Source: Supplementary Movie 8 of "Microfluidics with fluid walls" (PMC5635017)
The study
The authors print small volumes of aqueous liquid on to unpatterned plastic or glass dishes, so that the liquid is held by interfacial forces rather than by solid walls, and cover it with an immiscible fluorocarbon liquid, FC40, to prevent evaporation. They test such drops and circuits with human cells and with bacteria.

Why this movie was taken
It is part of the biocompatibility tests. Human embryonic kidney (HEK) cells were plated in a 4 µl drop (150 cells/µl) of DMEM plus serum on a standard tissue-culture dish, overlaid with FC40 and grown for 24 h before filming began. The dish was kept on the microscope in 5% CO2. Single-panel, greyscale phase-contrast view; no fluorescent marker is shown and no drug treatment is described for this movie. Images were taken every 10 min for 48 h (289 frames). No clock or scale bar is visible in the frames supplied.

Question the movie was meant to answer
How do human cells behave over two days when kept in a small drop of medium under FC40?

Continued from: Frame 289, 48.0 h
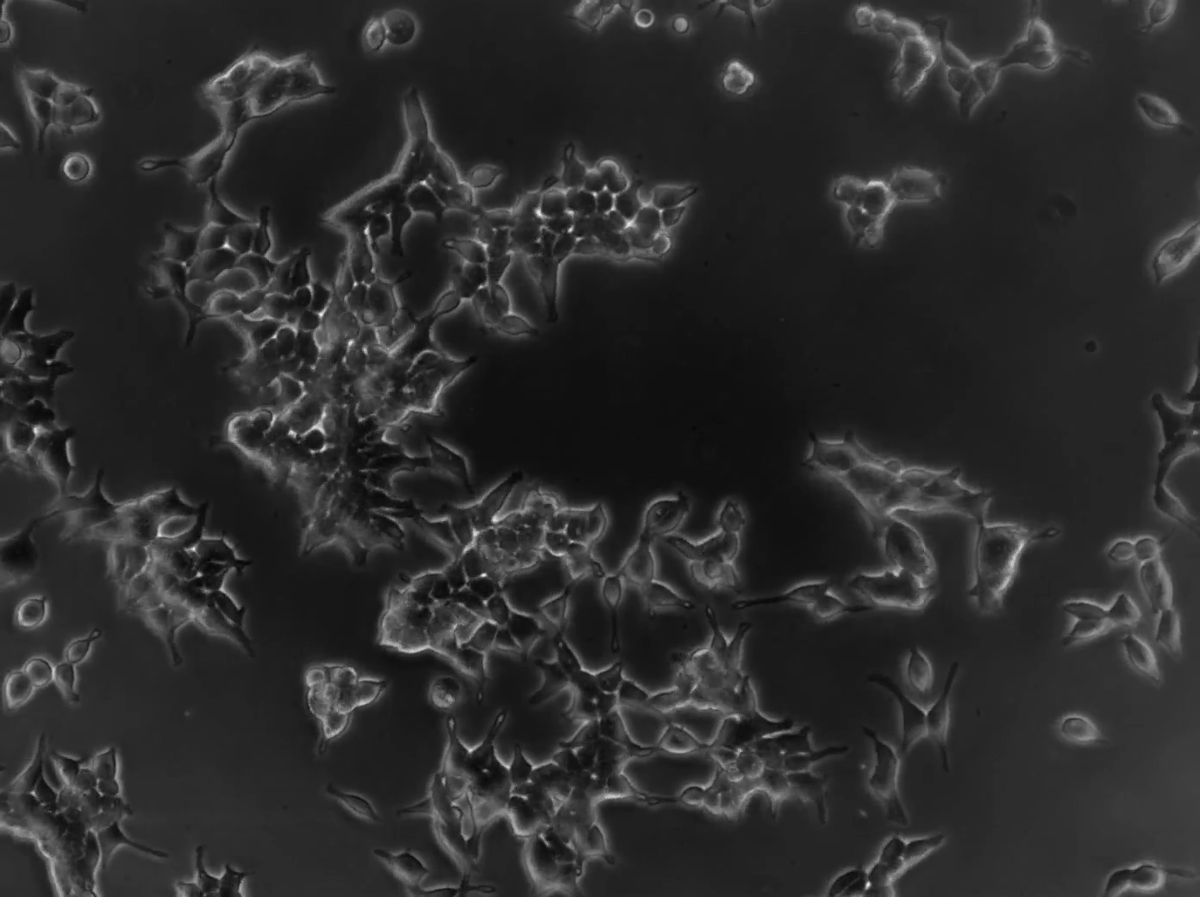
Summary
These HEK cells form an adherent, proliferating network in which adhesion to plastic, cell-cell cohesion and contractility compete. Mitosis repeatedly interrupts adhesion, and daughters then re-spread, as expected if integrin grip is restored. At 0.0 h, spindle-shaped and angular cells form open chains and small islands. Divisions are visible from the first hours, and by 15.2 h they and probably junctional contraction have packed the large upper island into a cobblestone sheet. One solitary cell rounds at about 12 h, cleaves at 12.7 h and is an attached pair by 15.2 h. Contacts stay reversible, and division both breaks and builds them: a chain parts at 1.8 h as its end cells round, a link is lost at 37.3 h as its cell enters mitosis, and daughters born at 29.7 h bridge two groups by 32.3 h. The arch above the large island snaps at 20.5 h, probably under tension, and is rebuilt by 26.2 h, partly by new daughters. From about 16 h, some groups draw into mounds, and several later re-spread. Divisions continue late, with a cleavage at 45.3 h. By 48.0 h the islands are larger and partly heaped, although a few bodies at the top never re-spread.

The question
In a drop under FC40, human cells stay attached, migrate, remake contacts and divide for the whole two days, from 24 to about 72 h after plating. The movie answers this behavioural question clearly. The area occupied by cells rises steadily, from about 22% to 40% of the field, and resolved cytokineses at 12.7, 29.7 and 45.3 h show divisions early and late. It answers only partly whether growth is normal: cells were not counted, heaping makes area an underestimate, migration into the field could add to the increase, and no conventional culture is shown alongside. A 1.8-fold rise in area over 48 h is of the order expected from a published doubling time of 43 h for serum-grown adherent HEK293 cells (PMC9485887), but area is not cell number. Probable deaths are few, but phase contrast alone cannot confirm them.

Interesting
First, cells leave the bare area enclosed by the upper, middle and right-hand islands largely empty for 48 h, while neighbouring islands thicken. Cohesion may outweigh dispersal, or that plastic may be less adhesive. The pattern is clear, the cause uncertain. Uniform fibronectin coating, or blocking cadherins, would separate these.

Second, groups switch between mounded and spread states: the far-left island mounds at 17 to 18.8 h and re-spreads by 22.2 h. This could reflect contractility close to the limit of substrate grip, but several mounds begin as cells round or divide there, so clustered mitoses could also start them. I am confident of the reversal, less so of the mechanism; a histone reporter with traction-force imaging and myosin inhibition would test it.

Third, prolonged rounding often ends in division. A cell between islands stays round for more than five hours and cleaves at about 41 h; an isolated cell stays rounded for about eight hours, cleaves at 38.2 h and its daughters spread, so neighbours are not required for recovery. Other isolated bodies at the top never recover. The long phase could be mitotic delay, or detachment in interphase followed by mitosis, which look alike in phase contrast. Histone and caspase reporters, with cells filmed at different light doses, would distinguish mitotic delay, detachment and death.

